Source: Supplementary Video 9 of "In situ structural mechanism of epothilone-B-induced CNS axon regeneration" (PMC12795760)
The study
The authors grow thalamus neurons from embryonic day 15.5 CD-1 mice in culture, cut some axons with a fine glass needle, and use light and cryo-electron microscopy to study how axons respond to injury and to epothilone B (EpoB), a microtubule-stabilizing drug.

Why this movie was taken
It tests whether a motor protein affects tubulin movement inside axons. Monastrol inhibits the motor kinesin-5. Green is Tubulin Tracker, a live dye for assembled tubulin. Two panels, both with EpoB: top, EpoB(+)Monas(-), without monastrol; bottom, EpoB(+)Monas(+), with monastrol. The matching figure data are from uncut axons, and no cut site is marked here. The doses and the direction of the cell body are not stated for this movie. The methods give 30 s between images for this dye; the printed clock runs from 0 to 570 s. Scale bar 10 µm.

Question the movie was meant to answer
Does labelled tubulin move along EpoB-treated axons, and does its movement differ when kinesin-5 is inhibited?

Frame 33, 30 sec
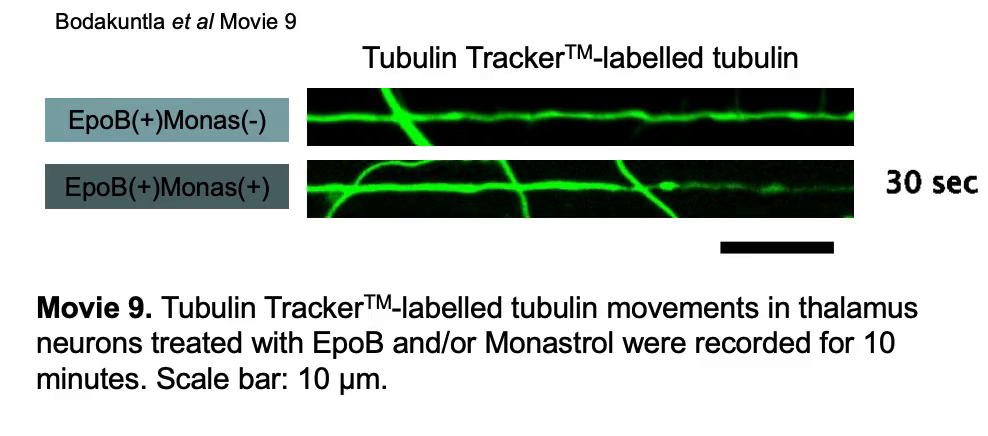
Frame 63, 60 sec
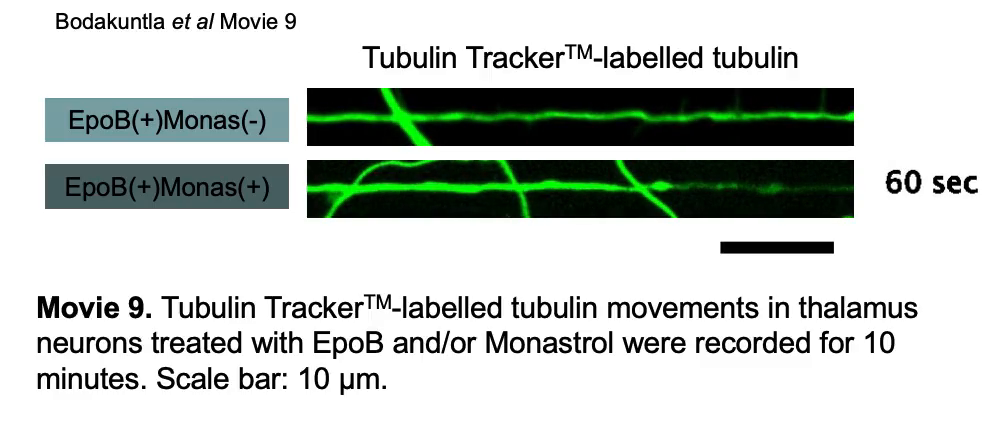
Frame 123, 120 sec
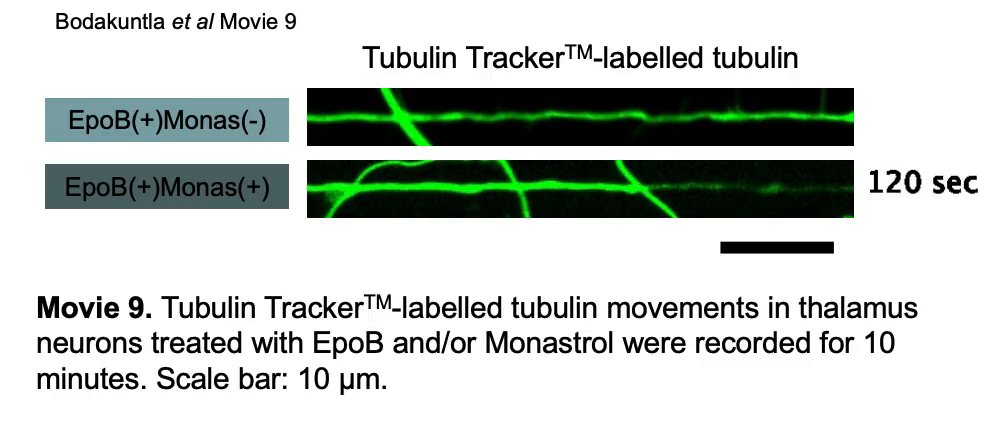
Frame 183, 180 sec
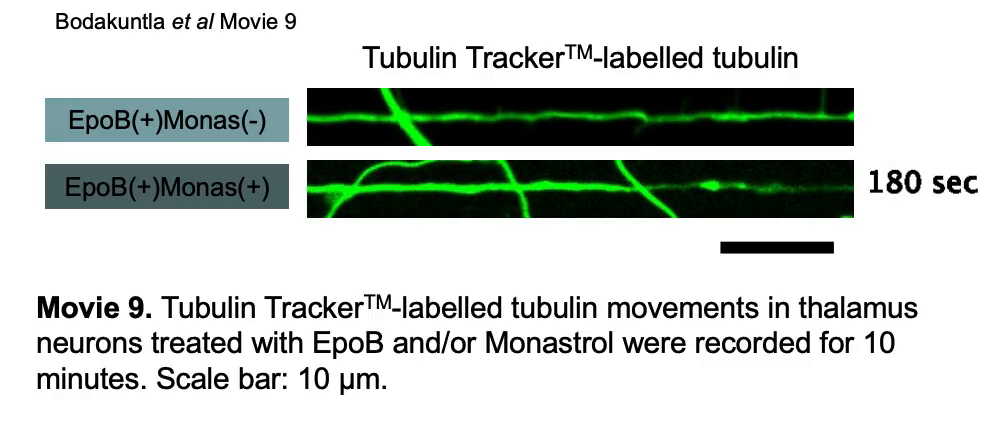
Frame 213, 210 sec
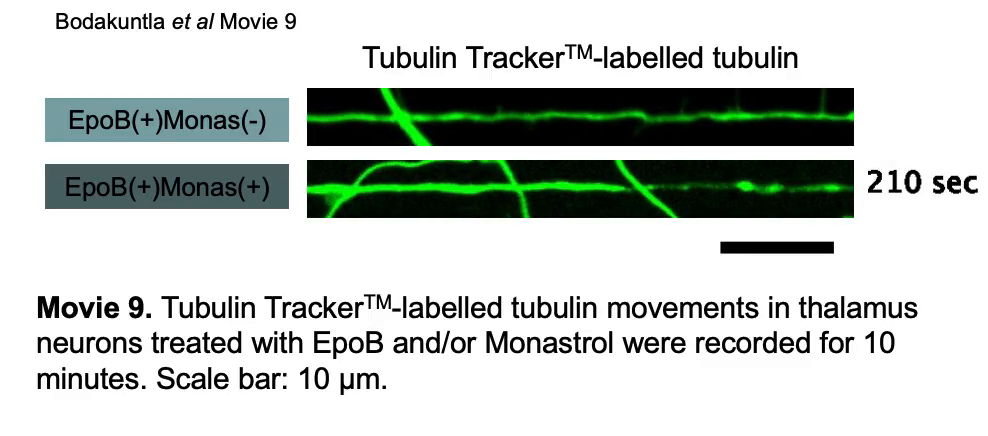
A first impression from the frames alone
A compact tubulin packet leaves the heavily labelled axon, shuttles up to about 10 µm and apparently returns, with little net transport. Seen: label emerges past the crossing at 30 s and is gone from the strand by 90 s. It emerges again at 150 s, stands about 6 µm out at 180 s and about 10 µm out at 240 s. It then reverses several times and is absent from the strand at 570 s, when a bulge reappears at the crossing. Known: EpoB opposes depolymerization, and bulk slow transport is net anterograde and steadier than this. Inference: stabilized polymer is being slid by opposing motors, and kinesin-5 activity is not required if monastrol worked. Repeated departure from and return to the same place over minutes is not explained by simple one-way slow transport. Alternatives are an organelle-driven swelling that carries or bunches polymer, a dye-accumulating organelle, or a second neurite tip running along the strand.

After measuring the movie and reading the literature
Glowing tubulin lump shuttles along an axon
In one drug-treated nerve fibre, a bright lump labelled for tubulin moves out about 10 µm and back with several changes of direction, much like smaller lumps in the paper's other movie without the second drug.

One test comes first because it went against me. A bulge beside the crossing seemed to shrink whenever the lump was out on the strand, as if one object left and re-docked. That relation (Spearman -0.63) falls to between -0.13 and -0.19 once vertical drift is partialled out, and unrelated windows on the axon correlate as strongly in the other direction. I no longer use it. Return of the same lump is directly seen in 0 of 2 excursions, since the heavy axon is saturated.

What is seen: in 1 of 1 monastrol-treated axon a bright lump moves both ways. It appears 2 µm past the crossing at 30-60 s and is absent at 90-120 s. A lump then stands 6 µm out at 180 s, about 10 µm out at 240-300 s, and 4 µm out by 450-540 s, with several reversals; it is gone at 570 s. Automatic linking follows it for 14 consecutive images at one threshold of three. Drift is below one pixel, so the displacement is real. It is not alone: smaller blobs accompany it and another lies 16.5 µm out at 210 s.

Is monastrol needed? Not for reversal in general. In the one Movie 8 uncut axon with EpoB and no monastrol, 4-5 of 5-8 mobile tracks go at least 2 µm each way at all thresholds; the uncut axon without EpoB has 3 at the lowest threshold and none at the higher ones. Against a simple EpoB rule, the Monas(-) EpoB axon of Movie 9 has 0 such tracks. With one axon per condition, no treatment effect can be claimed from the movies.

The paper reports that EpoB clusters move bidirectionally and plots inward and outward travel with and without monastrol. The finding is therefore an example of a reported behaviour. The passages read do not describe a packet's repeated excursions.

Cause is untested. Opposing-motor sliding is plausible, as short microtubules are known to move both ways in axons, but polymer, motors and kinesin-5 block are not shown. A moving swelling or organelle that holds dye remains possible: the lump is wider than the empty strand, and the dye gives weaker signal with other protein controls.

One caution survives: the text attributes transport to an anterograde kinesin-based motor, yet this illustrative axon shows large runs in both directions, and the paper's own plots include inward runs. Which direction is the cell body here is not stated. Score: real motion, largely reported.

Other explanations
These are not all exclusive with the bidirectional-cluster class.
1. Moving organelle or membrane swelling that holds dye or polymer, about 35 %. For: micrometre size, wider than the empty strand, satellites, reversals. The dye also gave weaker signal with spirals, free tubulin and p150 alone (panel c), so it is not a clean polymer marker. Against: dye alone nearly dark in vitro. Untested: no organelle marker.
2. Several clusters passing a window, no true return by one, about 45 % (raised from 35 % because the bulge evidence failed drift control). For: several blobs at 180-210 s and later, 30 s sampling, saturation. Against: linking gives one 14-image track at threshold 45.
3. Short stabilised microtubule bundle slid by opposing motors, about 30 %. For: rapid bidirectional movement of short microtubules is established. Against: polymer not shown; authors favour oligomers. Motors untested.
4. Second neurite tip or growth-cone wave, about 7 %. Against: detached, dim strand on both sides, reverses.
5. Drift, focus or display artefact making the motion, under 3 %. Against: drift below 1 px. But vertical drift correlates with strand signal (0.82), so focus or drift may affect brightness and the bulge, not the micrometre displacement.

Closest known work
Nearest, opened: PMC12795760 (source). Same experiment, bidirectional EpoB clusters, more outward travel with monastrol. Left as new: only the description of one large packet's two excursions, in one axon.
PMC3846809 (review, opened): short microtubule fragments of up to 10 µm move rapidly both ways in axons, dynein implicated; no EpoB, no large packet.
PMC5703968 (opened): mobile βIII-tubulin fragments co-moving with dynein and synuclein, bidirectional particles in DRG axons; other cells and label, no EpoB.
PMC9635824 (opened): array-wide retrograde microtubule flow, about 0.5 µm/min, and density cycles; slower, a different phenomenon.
PMC2064629 (Myers and Baas 2007, kinesin-5 as brake): only its citation seen; opening failed.
PMC9635826, PMC5107872: title and abstract opening only.

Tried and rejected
A check kymograph and saturation values used the wrong rows; redone in a check. Upstream tracking in the saturated axon saw no continuous track, but clipping makes it insensitive; no negative claimed. Blob totals in a check and peak totals in a check mix bleaching and fixed spots; not used to compare treatments. A check empty-strand widths at 30-60 s failed because the crossing neurite intrudes. Bulge as docking evidence: failed drift control in a check, withdrawn; the earlier p values also ignored time correlation and a post hoc choice. The line-profile tracker missed the visible Monas(+) packet, so its zero for Monas(-) does not count; the two-dimensional tracker finds the packet at threshold 45 and gives 0 both-way tracks in Monas(-), one axon only. That tracker also scored a both-way track in the heavy axon at 20-24 µm and another joining the bulge to the crossing; both lie in saturated pixels and are not used. The claim that no-EpoB spots are simply stationary was narrowed, as dim both-way tracks appear at the lowest threshold.

